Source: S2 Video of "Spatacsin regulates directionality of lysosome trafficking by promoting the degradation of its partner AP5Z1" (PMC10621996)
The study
The authors ask what spatacsin, the protein missing in hereditary spastic paraplegia type SPG11, does for lysosomes. They compare cultured mouse embryonic fibroblasts with spatacsin (Spg11+/+) and without it (Spg11-/-).

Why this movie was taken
It is the wild-type (Spg11+/+) example for following lysosome shape and movement; a companion movie shows a knockout cell. The fibroblast expresses Lamp1-mCherry, a marker of late endosomes and lysosomes, displayed in green. Magenta is not a second stain: it is an overlay marking objects detected as tubular endolysosomes. Live imaging, according to the methods on a spinning disk confocal at 37°C with a 63x objective. Single panel. The caption gives one frame every 750 ms, playback sped up 4.5 times (the general methods say one image per second for 1 minute); about 72 frames, no clock printed. Scale bar 10 µm.

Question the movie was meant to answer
In a wild-type cell, what shapes do the Lamp1-labelled compartments have, and how, if at all, do those detected as tubular move over time?

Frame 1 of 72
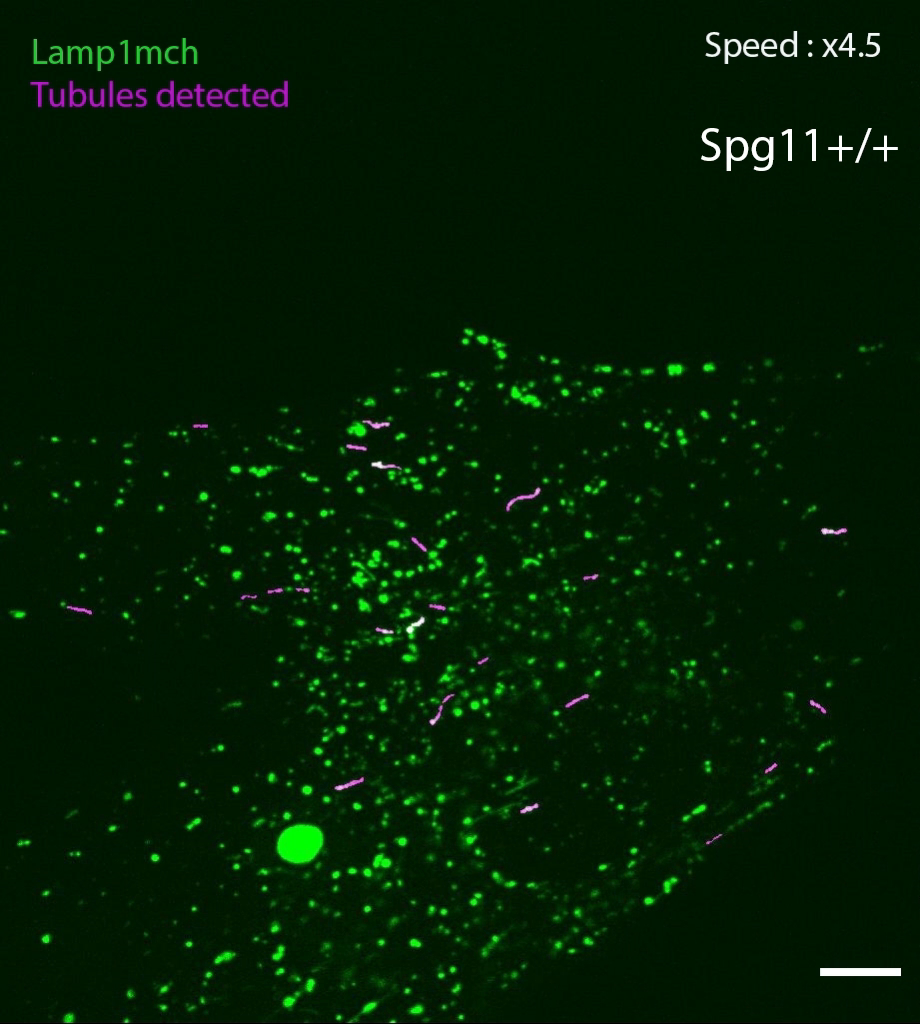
This spread fibroblast keeps its degradative system as hundreds of separate late endosomes and lysosomes, outlined by Lamp1-mCherry, a protein of their limiting membrane. These organelles receive endocytic and autophagic cargo, digest it, and exchange content by brief contacts and fusion. To stay in balance they must also give membrane back: in other cells, tubules are drawn out of lysosomes along microtubules, probably by kinesin, and pulled back through dynein (PMC11188082), or cut off to recycle membrane. Fibroblasts without spatacsin form fewer of these tubules (PMC6797781). Spatacsin is present here, so this cell sets the baseline for their shape and movement.

At this moment most compartments are round, about a micrometre or less across, crowded in the central cytoplasm and thinning toward the periphery, with some lined up along the cell margins. About two dozen are marked as tubular, mostly 1–4 µm long; they lie both centrally and near the edge, some straight, some curved, as expected if they follow microtubules, which are not labelled. Some may be short chains of neighbouring vesicles rather than one continuous tube, and a few unmarked compartments also look elongated. One body nearly 6 µm wide is probably a greatly enlarged endolysosome or an aggregate of overexpressed marker. A single frame cannot show which compartments move.

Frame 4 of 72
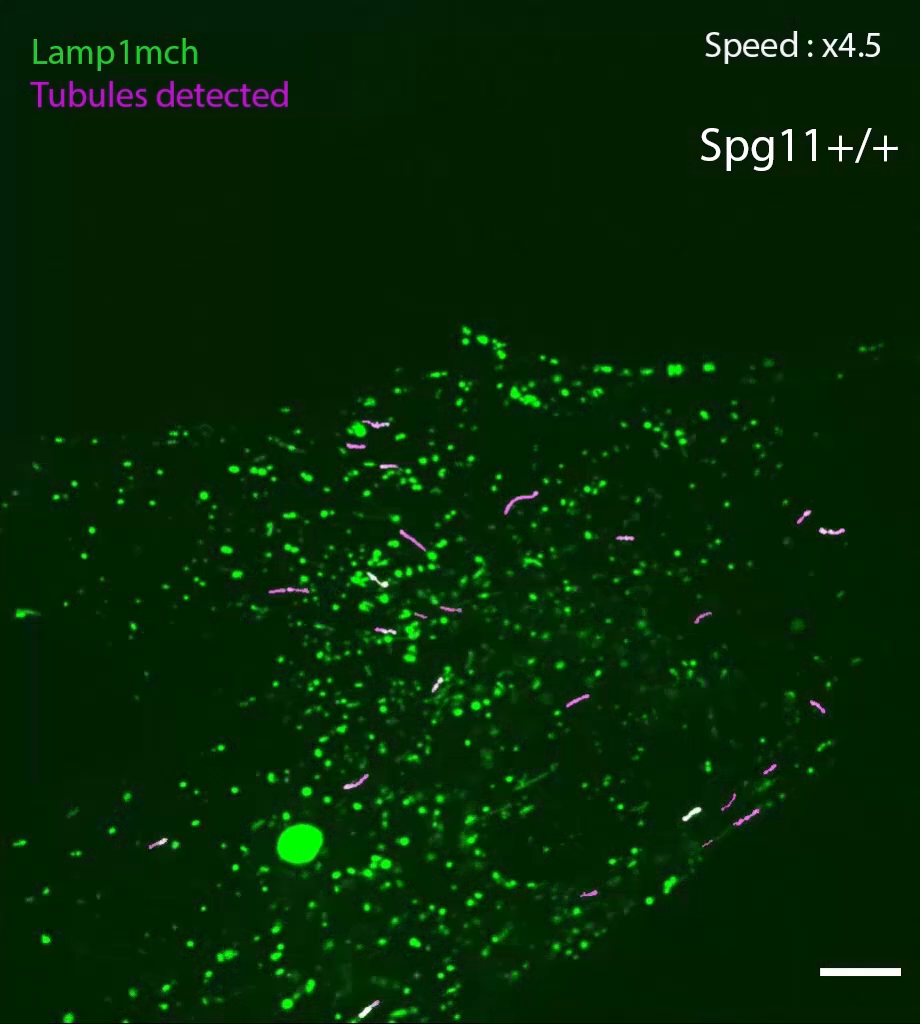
Two behaviours now separate within this cell's endolysosomes: a few travel or change shape quickly, while most barely move in about two seconds. Between the huge Lamp1 body and the cell's left margin, a thin tubule is drawn out to about 3 µm from a bright compartment, then parts from it and travels nearly 5 µm outward, further at each step. The compartment stays in place with about half its earlier Lamp1 signal. This fits a tubule pulled off its parent, but two organelles that had lain side by side would look the same. At roughly 2 µm/s along one steady course, the tubule is too fast and directed for diffusion, so a microtubule motor is probably pulling it; without labelled microtubules, kinesin and dynein cannot be told apart. In the last step a bright round body starts inward along nearly the same line, at over 3 µm/s.

In the crowded central region, a thin tubule lengthens from about 2 to 4 µm as one end advances and the other stays beside a round lysosome, as if membrane were being drawn out of it, though a connection is not resolved. Several other tubules, including the long curved one, stay almost in place, perhaps tethered. Marks often appear or vanish between frames, so a lost mark does not by itself show fission.

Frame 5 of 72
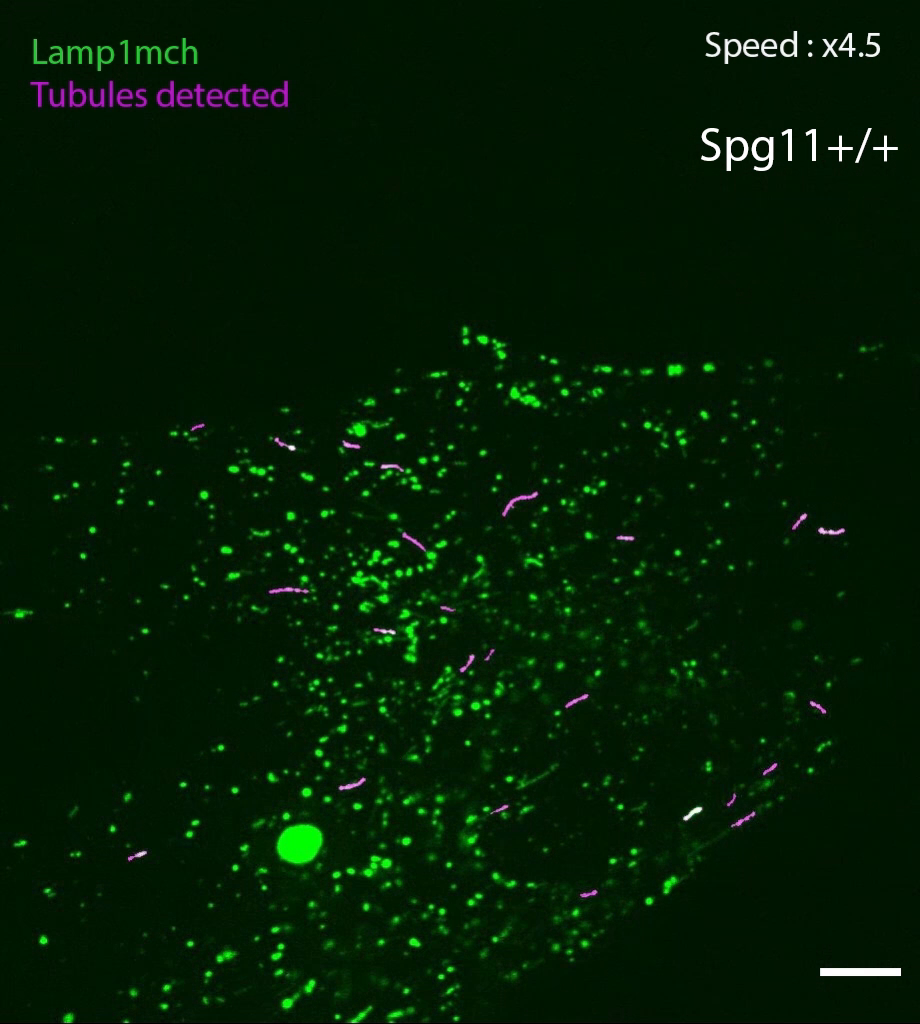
The contrast between moving and parked endolysosomes continues, and traffic on one line now runs both ways. The tubule that left the bright compartment covers nearly 3 µm more outward along about the same course, keeping its short, rod-like shape. That is over 3 µm/s at the caption's frame interval, faster than its earlier average, so it is probably still pulled along a microtubule, perhaps by several motors with little drag. The round body that passed it keeps running inward at a similar speed and comes within about 1.5 µm of the compartment the tubule left. Opposite runs on nearly one line suggest opposing motors, or neighbouring microtubules of opposite polarity.

The thin central tubule, by contrast, has stopped extending: it stays near 4 µm or slightly shorter, its near end still beside the round lysosome. The pulling force has perhaps come into balance with membrane tension, or the motors have paused; nothing shows it being cut. The long curved tubule and most round lysosomes also hold their places.

Two compartments that lost their tubule marks, one in the central cluster and one beside a large lysosome near the upper margin, remain visible and elongated. These losses therefore reflect detection rather than fission, and counting marks would underestimate tubules here.

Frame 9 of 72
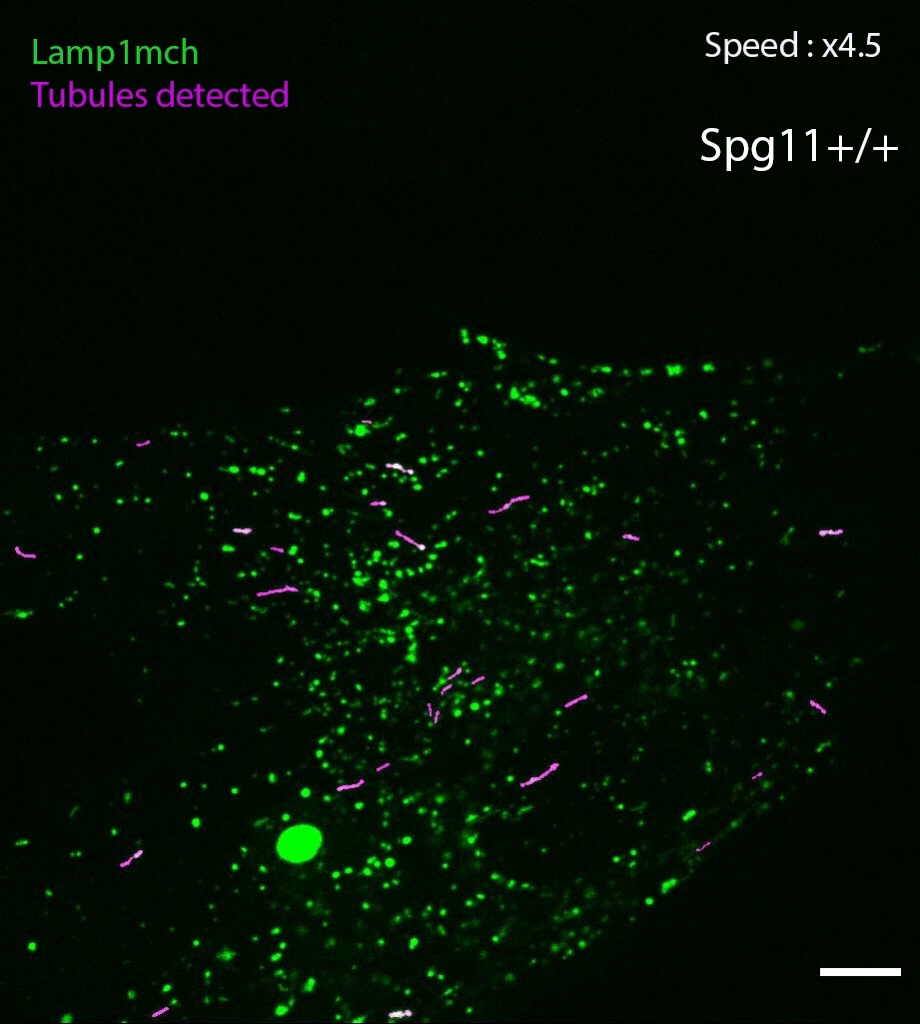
The central tubule now separates from the round lysosome it was drawn along. The lysosome first elongates and becomes two-lobed; then one lobe leaves with the tubule as a bulb at its near end, about 1.5 µm away. The lysosome left behind keeps about three quarters of its earlier Lamp1 signal. That fits a tubule taking membrane off its parent, although a vesicle sliding out from behind the lysosome would look alike.

The longer tubules slowly slide along their own axes while keeping their length, so whole organelles are being hauled. The long curved tubule, which I suggested might be tethered, creeps about 1.5 µm over 3 s (roughly 0.5 µm/s) and relaxes into a shallower bend. Another, nearly 5 µm long, advances nearly 2 µm within about 1.5 s, then stops. The huge Lamp1 body and many round lysosomes stay put, which rules out stage drift.

On the left, the inward-running round body reaches the compartment the earlier tubule left, and the two become indistinguishable; contact or fusion would look the same. In the central bundle of fine threads, one long mark gives way to short pieces, which could be fission or packed threads merged and split by detection. A faint, newly marked 5 µm tubule right of the bundle was already present unmarked.

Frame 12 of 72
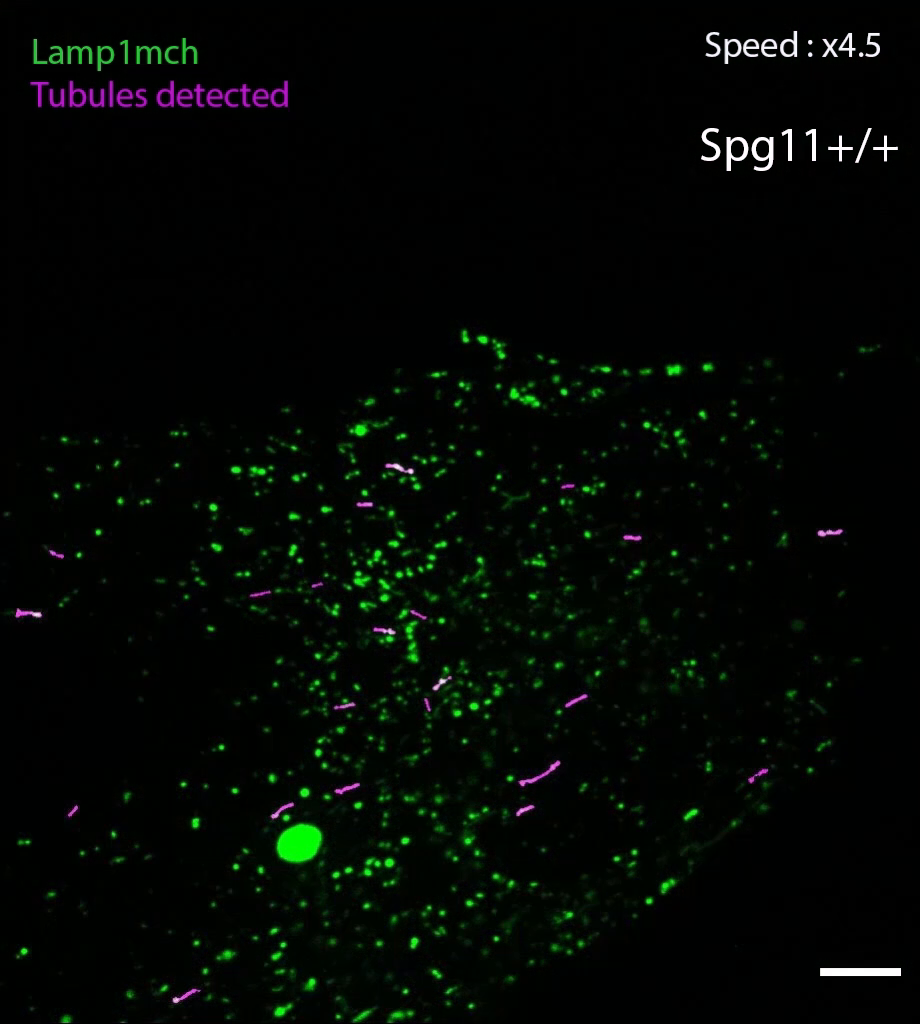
The thin central tubule now travels as a whole organelle, tubule in front and bulb behind. Over about 2 s the bulb covers nearly 3 µm away from the round lysosome, along the line its tubule had taken. The mark shrinks from nearly 4 to about 2 µm and then disappears, but a faint thread still runs ahead of the bulb and bends past a neighbour, so much of this shortening is a detection loss. Motors probably pull near the leading tip while the bulb is dragged after it.

The long curved tubule hooks at one end and then appears as a faint Y, with two arms at its other end. Motors pulling a second branch onto a crossing microtubule could do this, but two overlapping tubules would look alike. It loses its mark while still visible.

The tubule of 4–5 µm that had slid and stopped is now marked over only about 2 µm, yet signal continues along its former length, so this does not show a cut. Meanwhile, a short tubule at the far left runs nearly 4 µm inward at about 1.7 µm/s, while the faint 5 µm tubule right of the central bundle stays nearly still. On the left, the two bodies that met still form one outline.

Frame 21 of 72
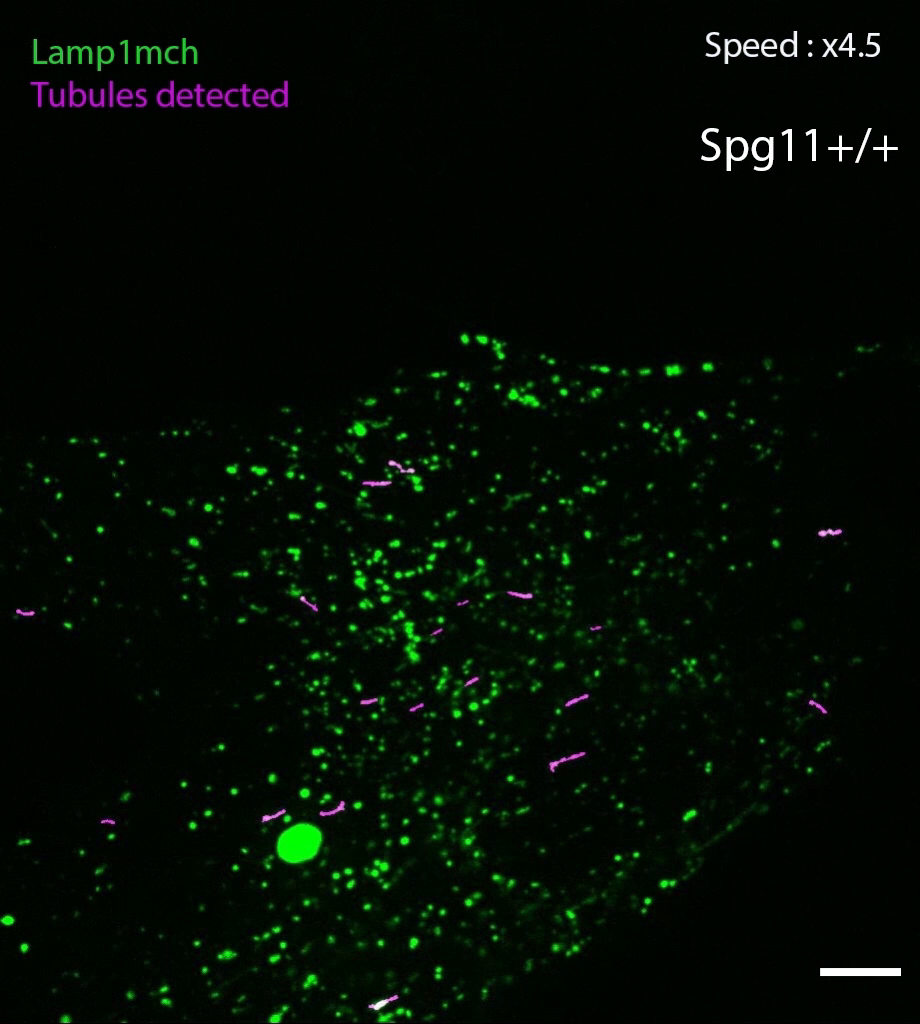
Pausing and running now look like two states of the same endolysosomal tubule. The 5 µm tubule right of the central bundle rests for about 2 s, then sets off along its own axis, its rear gaining about 4 µm and its front about 3 µm by the end of the interval. It shortens from nearly 6 to about 4.5 µm and ends slightly hooked at its trailing tip. A little signal stays where its rear had been: it either shed membrane or slid off a stationary neighbour. Its earlier rest was a reversible hold, and a neighbouring tubule stays parked throughout.

The central tubule with its bulb is hauled about 7 µm more in 6 s, turns sharply, and stops. The tubule enters the turn first and the bulb swings round after it, so the leading end chooses the track.

Left of the cluster, the tubule is marked over its full 4 µm again, draws its rear up, and parks. A new mark further in, at a steeper angle, follows a thin process that was already faintly visible, so it may be another compartment.

The two round bodies on the left part again, so their meeting was a contact and not fusion. The Y stays recognisable throughout, which makes a brief crossing of moving tubules less likely. No cut is resolved.

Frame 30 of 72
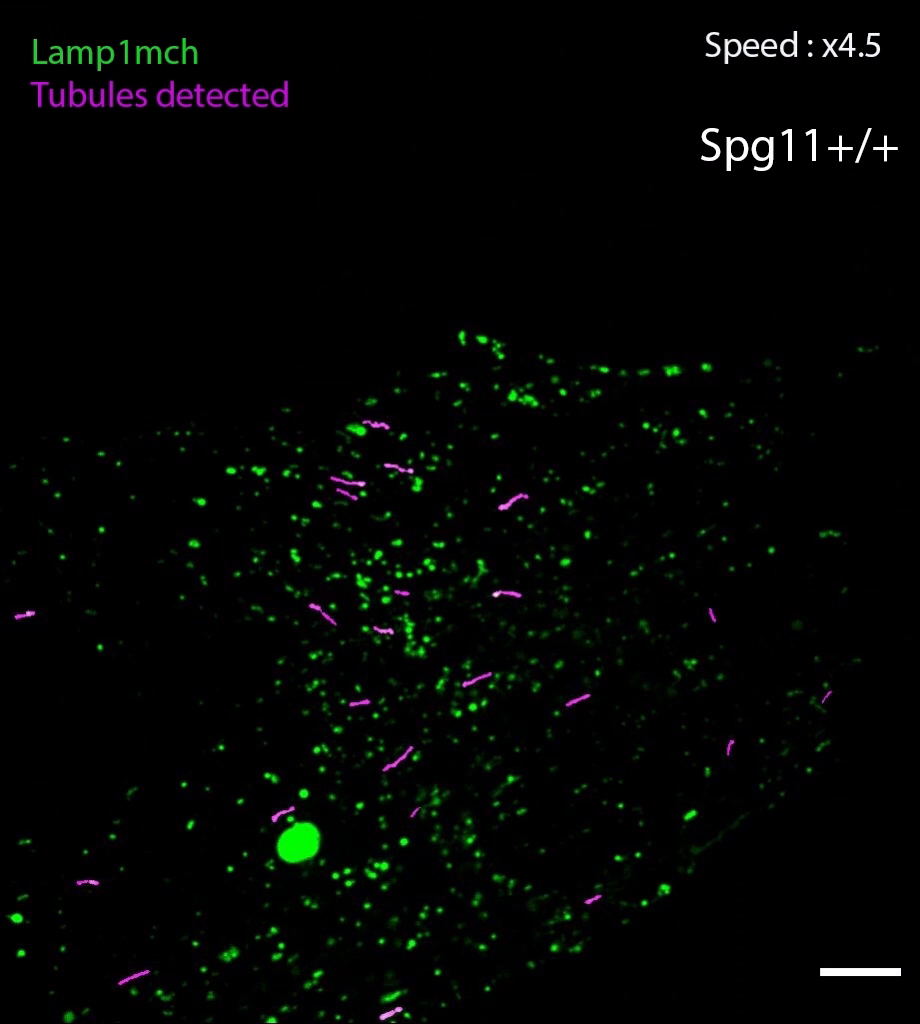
This cell's tubules can reverse, turn and stretch while they travel. The 5 µm tubule right of the central bundle now heads back, its former trailing tip leading at about 0.9 µm/s. The hook stays in place as the tip passes it, so it was a stationary neighbour. The mark then shortens and gains a bright round front end, but that end is a lysosome that had stood there all along, and a faint thread emerges beyond it: the tubule is sliding past. Reversal fits opposing kinesin and dynein on one organelle.

The Y loses one of its arms within about 2 s and becomes an unbranched tubule; the arm was probably drawn back, though an overlapping tubule moving off is possible.

A tubule beside the huge Lamp1 body turns sharply and travels about 10 µm toward the central cytoplasm. It finally stretches to about 4 µm as its front advances while its rear holds. The thin tubule left of the cluster likewise lengthens to about 4 µm before its rear follows, supporting motors pulling at one end. What is probably a single rod enters from the lower left margin, covering about 12 µm in 4.5 s, while the parked neighbour has not moved. No fission is resolved.

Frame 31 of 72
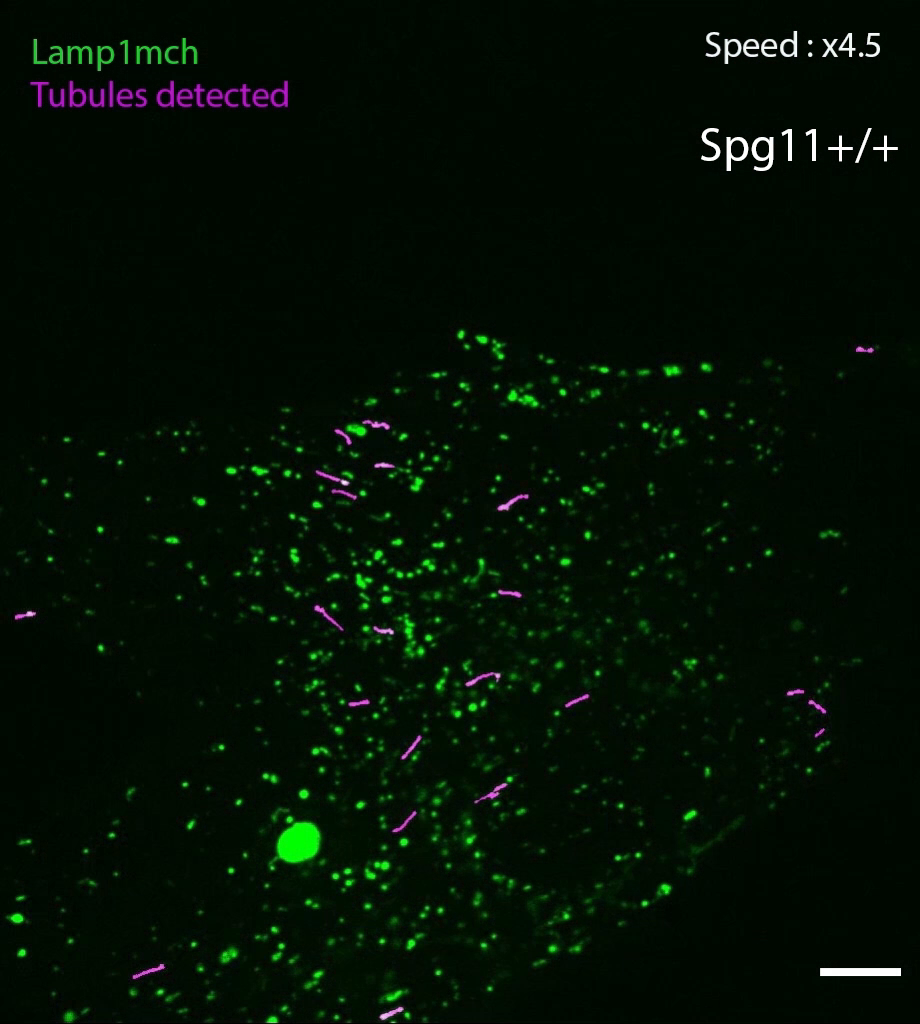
The tubules alternate between stretching and catching up as they travel. The one that left the huge Lamp1 body turned out to have a lagging rear: over one 0.75 s interval its rear moves about 2.4 µm and its front about 1.4 µm, so it shortens from about 4 to just over 3 µm. This fits motors pulling near the front, then elastic membrane recoiling once the rear lets go. Left of the cluster the opposite phase continues, its front outrunning its rear.

In the upper cytoplasm, a 4 µm tubule slides about 2 µm outward, thin end first, carrying its bright round end behind it. It is probably the organelle that left the central round lysosome, moving again after a rest of several seconds. Two neighbouring tubules hardly shift, so motors or tethers are probably controlled on each organelle separately.

The tubule that was sliding past a stationary lysosome now lies beyond it, over 4 µm long, so it came through without visible fusion. The rod from the lower left margin keeps running at about 2.5 µm/s. The curved compartment by the huge body loses its mark but remains faintly visible. No fission is resolved.

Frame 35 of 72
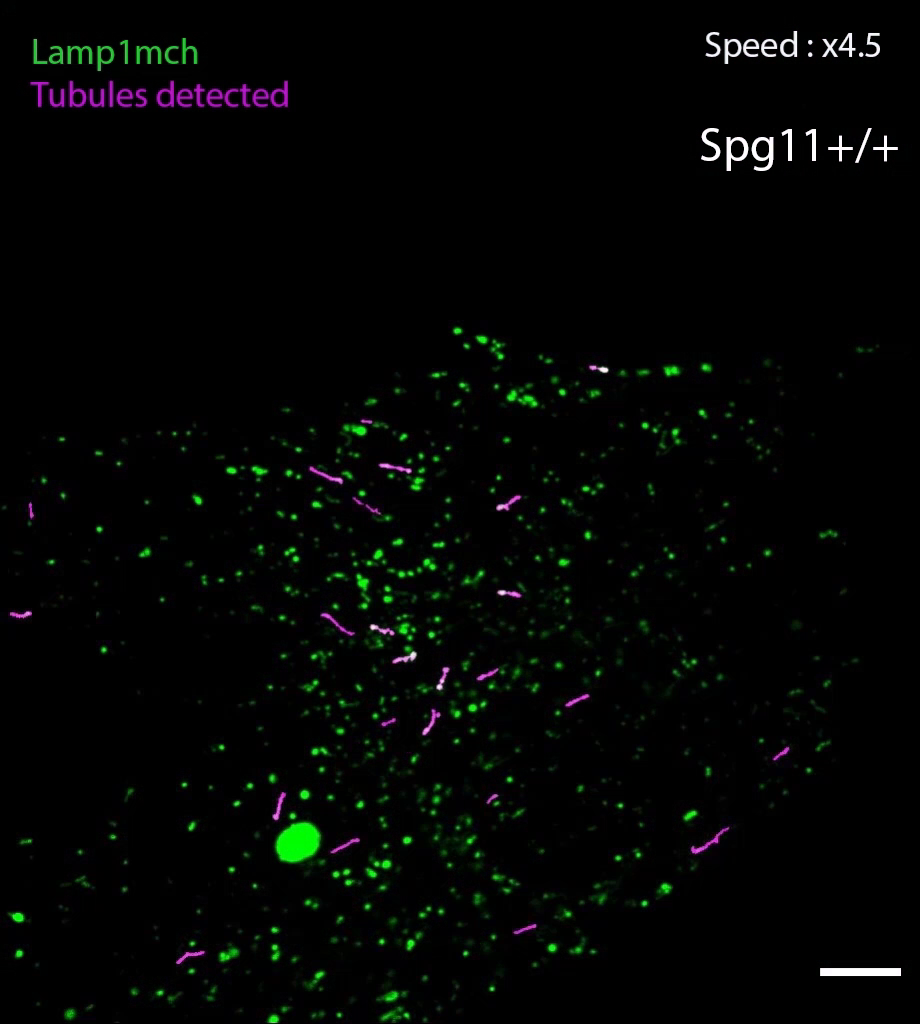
Endolysosomal traffic near the huge Lamp1 body now runs both ways. One tubule heads toward it, covering about 7 µm in 3 s as run, near-stop, run, and ends between 1 and 2 µm from its edge; no contact or fusion is visible. Another, probably the tubule that left earlier, continues away at about 1.2 µm/s. It loses its mark briefly while still visible, then curves as it advances. Opposite directions in the same region suggest mixed kinesin and dynein activity, or microtubules of opposite polarity.

The curved compartment beside the huge body straightens to about 3 µm, showing that tubules can also change shape in place. The rod from the lower margin keeps running inward near 2 µm/s, bends, then slows sharply, perhaps meeting an obstacle or changing tracks.

In the central bundle, one mark again breaks into two pieces, but fission remains unresolved. The newly marked margin thread was faintly present before, so it did not just form.

